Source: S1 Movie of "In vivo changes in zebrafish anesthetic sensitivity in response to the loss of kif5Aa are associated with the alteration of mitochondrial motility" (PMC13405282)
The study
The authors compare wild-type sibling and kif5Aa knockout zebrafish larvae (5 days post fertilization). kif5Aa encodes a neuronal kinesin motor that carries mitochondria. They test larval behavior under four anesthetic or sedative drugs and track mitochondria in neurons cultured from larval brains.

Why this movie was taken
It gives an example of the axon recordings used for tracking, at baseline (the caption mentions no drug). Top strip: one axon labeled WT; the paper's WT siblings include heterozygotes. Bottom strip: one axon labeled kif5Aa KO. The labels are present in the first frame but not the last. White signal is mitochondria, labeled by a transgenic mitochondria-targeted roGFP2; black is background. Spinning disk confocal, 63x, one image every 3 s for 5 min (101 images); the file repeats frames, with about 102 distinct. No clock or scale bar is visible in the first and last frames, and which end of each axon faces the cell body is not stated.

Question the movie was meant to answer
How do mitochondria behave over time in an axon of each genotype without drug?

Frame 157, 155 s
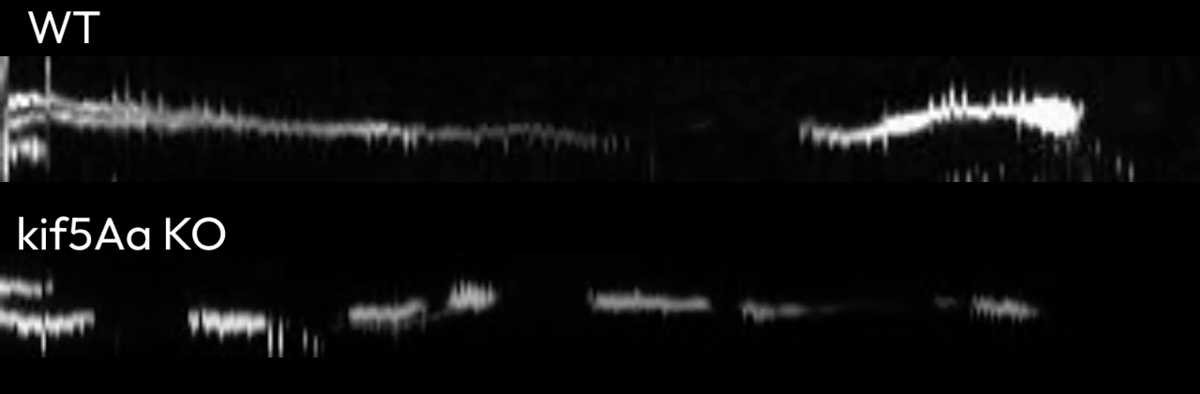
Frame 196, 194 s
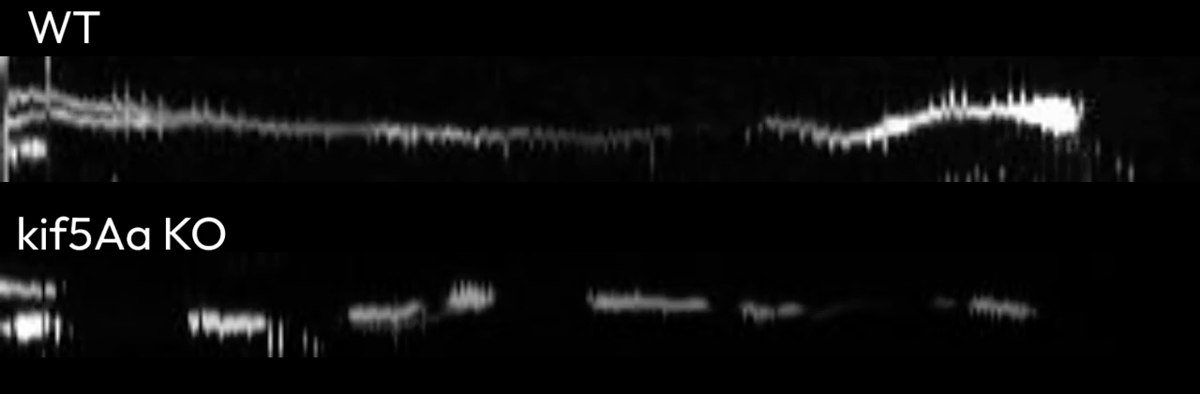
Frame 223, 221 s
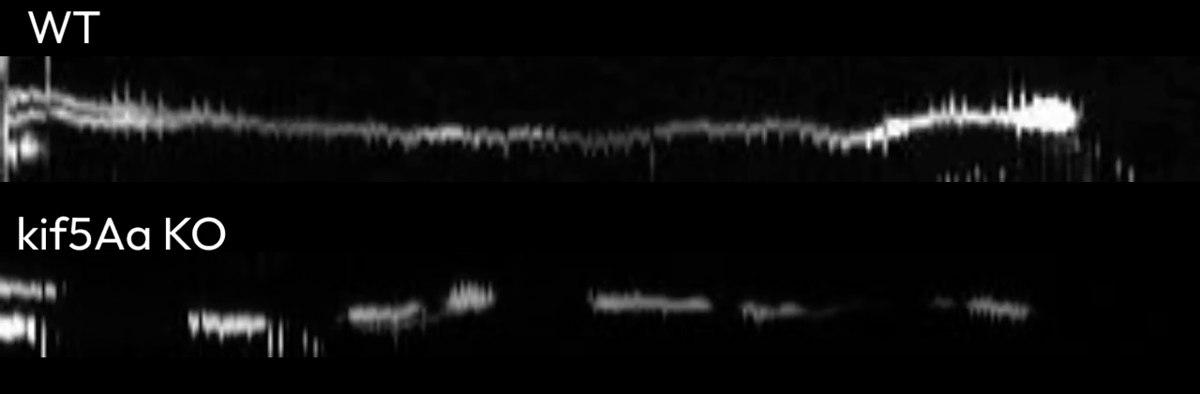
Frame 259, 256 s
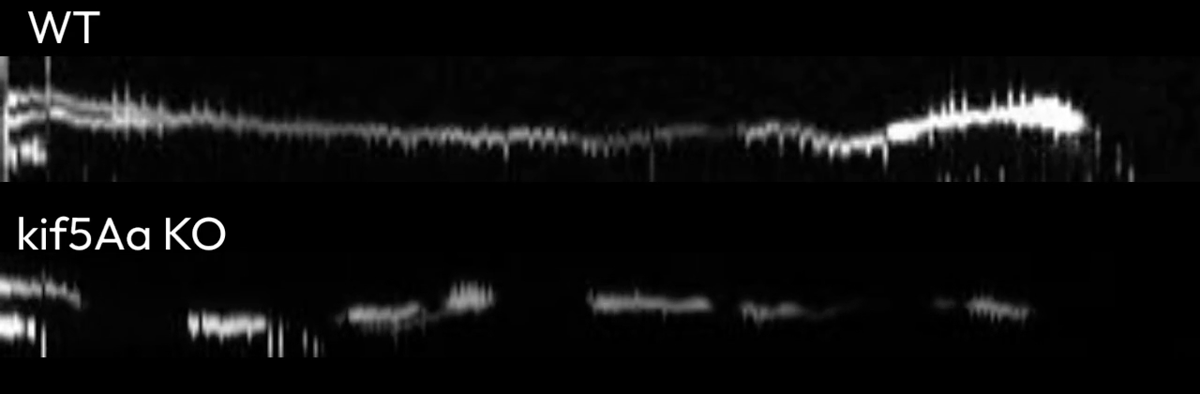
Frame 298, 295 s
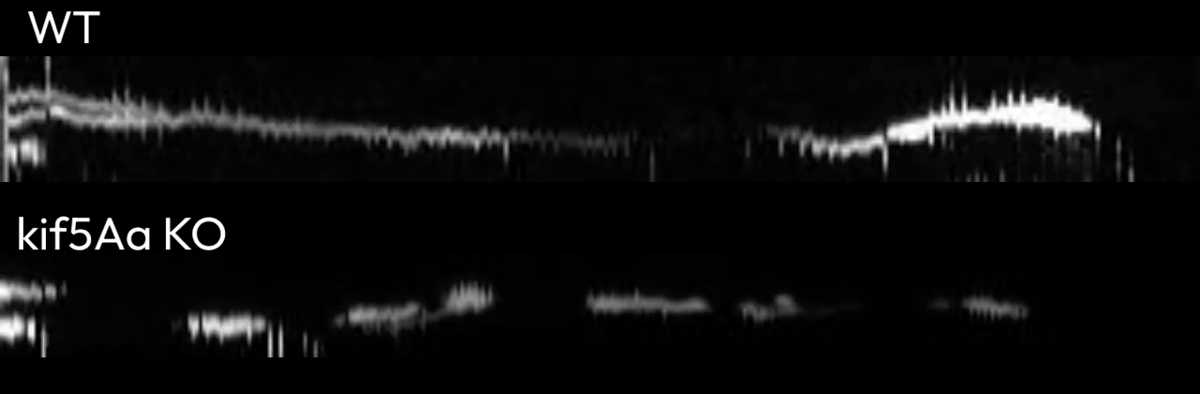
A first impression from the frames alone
The mitochondrial neck empties and refills as the bridge forms. Frames: by 214 s the neck is much dimmer. The far body has become compact and sharp-edged, and the near segment is brighter. At about the same time the last gap fills on the side facing the strands. By 221 s the neck has partly recovered. Established: roGFP2 sits in the matrix, so a bleaching or focus change should not dim the middle while both flanks stay bright. Inference: matrix may be pushed out of a constricted tubule in a brief pearling or peristaltic event, or drawn toward the new extension, so that building the bridge borrows volume from the neck. The notes describe both events but do not propose that they are coupled.

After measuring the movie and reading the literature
Axonal mitochondrion briefly dims as a gap closes
In one axon, a stretch of mitochondrial label between two bright blobs lost about a third of its light and regained it within roughly 12 seconds, once, just as a thin bridge of label closed a nearby gap, but nothing shows that one event fed the other.

In one wild-type-labelled axon, a bright mitochondrial group consists of a near swelling, a thinner neck and a large body. Thin extensions from this group and from a fainter strand on the other side close a dark gap during the movie.

What could not be tested comes first. There is no z-stack, unclipped data, second excitation wavelength or membrane marker, so thinning, membrane continuity and flow of matrix remain untested. The one test of transfer that the file allows came out against it: the near swelling gains essentially nothing and the body slightly loses light while the neck dims.

The dimming itself is real, one event in one axon. The neck loses about a third of its light, bottoms at 211 s and is near baseline at 217 s. It is the strongest dip of that region, and planted dips of the same size are found in 65 of 67 positions. Frames are regular and flicker is small. The bridge-side shoulder dims by about a fifth at the same time. The first reader's "near segment brighter" is not supported, and the body's compact look reflects a taller clipped core with a smaller bright area.

A brief stretch or thinning between swellings is the leading reading, at about 40%. All neck windows bottom in the same image and the apparent width does not broaden. Mild defocus remains possible: the axon is drifting sideways, and light in the wings rises relative to the core. So does a local redox or pH change, because the label is itself a redox sensor, which the first reader's argument overlooked. Published redox events in axons recover far more slowly, though pH recovers faster.

Coupling to the bridge rests on one coincidence. A shift test over the whole movie gives p = 0.012, but it was chosen after seeing the event; within the period when the bridge is forming, such a match is expected about one time in six. Only one of the six largest bridge gains has a neck dip, and the neck refills while the bridge stays filled. Borrowed volume is therefore disfavoured; a transient pull is only possible.

The source paper reports motility, distance and velocity, and none of the mitochondrial figures or supplements opened shows this event. The nearest known work is spontaneous contraction and re-elongation of axonal mitochondria with the same sensor, followed by reversible pearling and pulled tubules. What is left as new is one unexplained coincidence, worth a check in raw data but not a finding.

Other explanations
1. Local defocus or lateral wobble (about 20%). FOR: neck and shoulder, the thinner parts, dip together while thick clipped swellings could hide it; neck y moves 20 to 25 px over 205-229 s; wing/core ratio rises. AGAINST: half-height width unchanged; y shift persists after light recovers.
2. Local redox or pH transient (about 20%). FOR: label is mito-Grx1-roGFP2; oxidation lowers 488-excited light (established); flanks need not gain, as observed; single axonal mitochondria show such events with shape change. AGAINST: published redox recovery about 200 s, here about 6 s from minimum; pH recovers faster, so pH is less excluded; excitation not found in the text.
3. Separate mitochondria sliding apart and back (about 15%). FOR: strand ends retract and re-extend elsewhere in this axon. AGAINST: no travelling edge at 3 s.
4. Bleaching, flicker or splice (under 5%). AGAINST: recovery; flicker SD 2.8%; regular frames.

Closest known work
Nearest: PMC4802380 (opened passages). Mouse axonal mitochondria with mito-Grx1-roGFP2 spontaneously contract, take pearl-on-string form when long, and re-elongate. Same: probe family, axon, reversible local change. Differs: two-wavelength imaging, recovery about 200 s for redox, no bridge. Left as new: only the coincidence with a closing gap in a zebrafish axon, n = 1.
PMC13627768 (opened passages): reversible pearling from calcium or mechanical force. Differs: beads and continuity are required and are not shown here.
PMC10998583 (opened passages): a pulled tubule leaves a more spherical body and may retract. Differs: no refilling neck; membrane label, non-neuronal cells.
PMC7478960 (opened passages): KIF5B-driven tubules extend, retract and fuse into a network. Differs: COS-7 cells in the main examples; no transient neck dimming in passages read.
PMC11853634 (opened passages): light-induced reversible pearl necklace, fission-restricted fibroblasts, red dyes only.
PMC12586885: not in the open collection, not read.

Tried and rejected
Light budget: at 211 s neck -1354, shoulder -425, body -156, tip -125 against bridge +471, extension +83, near +6; it does not close, and clipping prevents a firm conclusion. An earlier budget against pre and post images gave loss 1464, gain 293.
Anticorrelation of neck and bridge steps: none (+0.12).
Other bridge gains as repeats: 5 of 6 without a dip; 7 of 8 in the longer list.
Compact body as matrix gain: bright area shrank.
Other WT dips (about 20, 105, 131-143 s) are mostly retraction of strand ends, not the same event.
KO scan: 0 dips in 37 windows at the main threshold, one edge window at a lower threshold; first normalisation failed (nan). KO organelles are short and separate, so this is no genotype test.

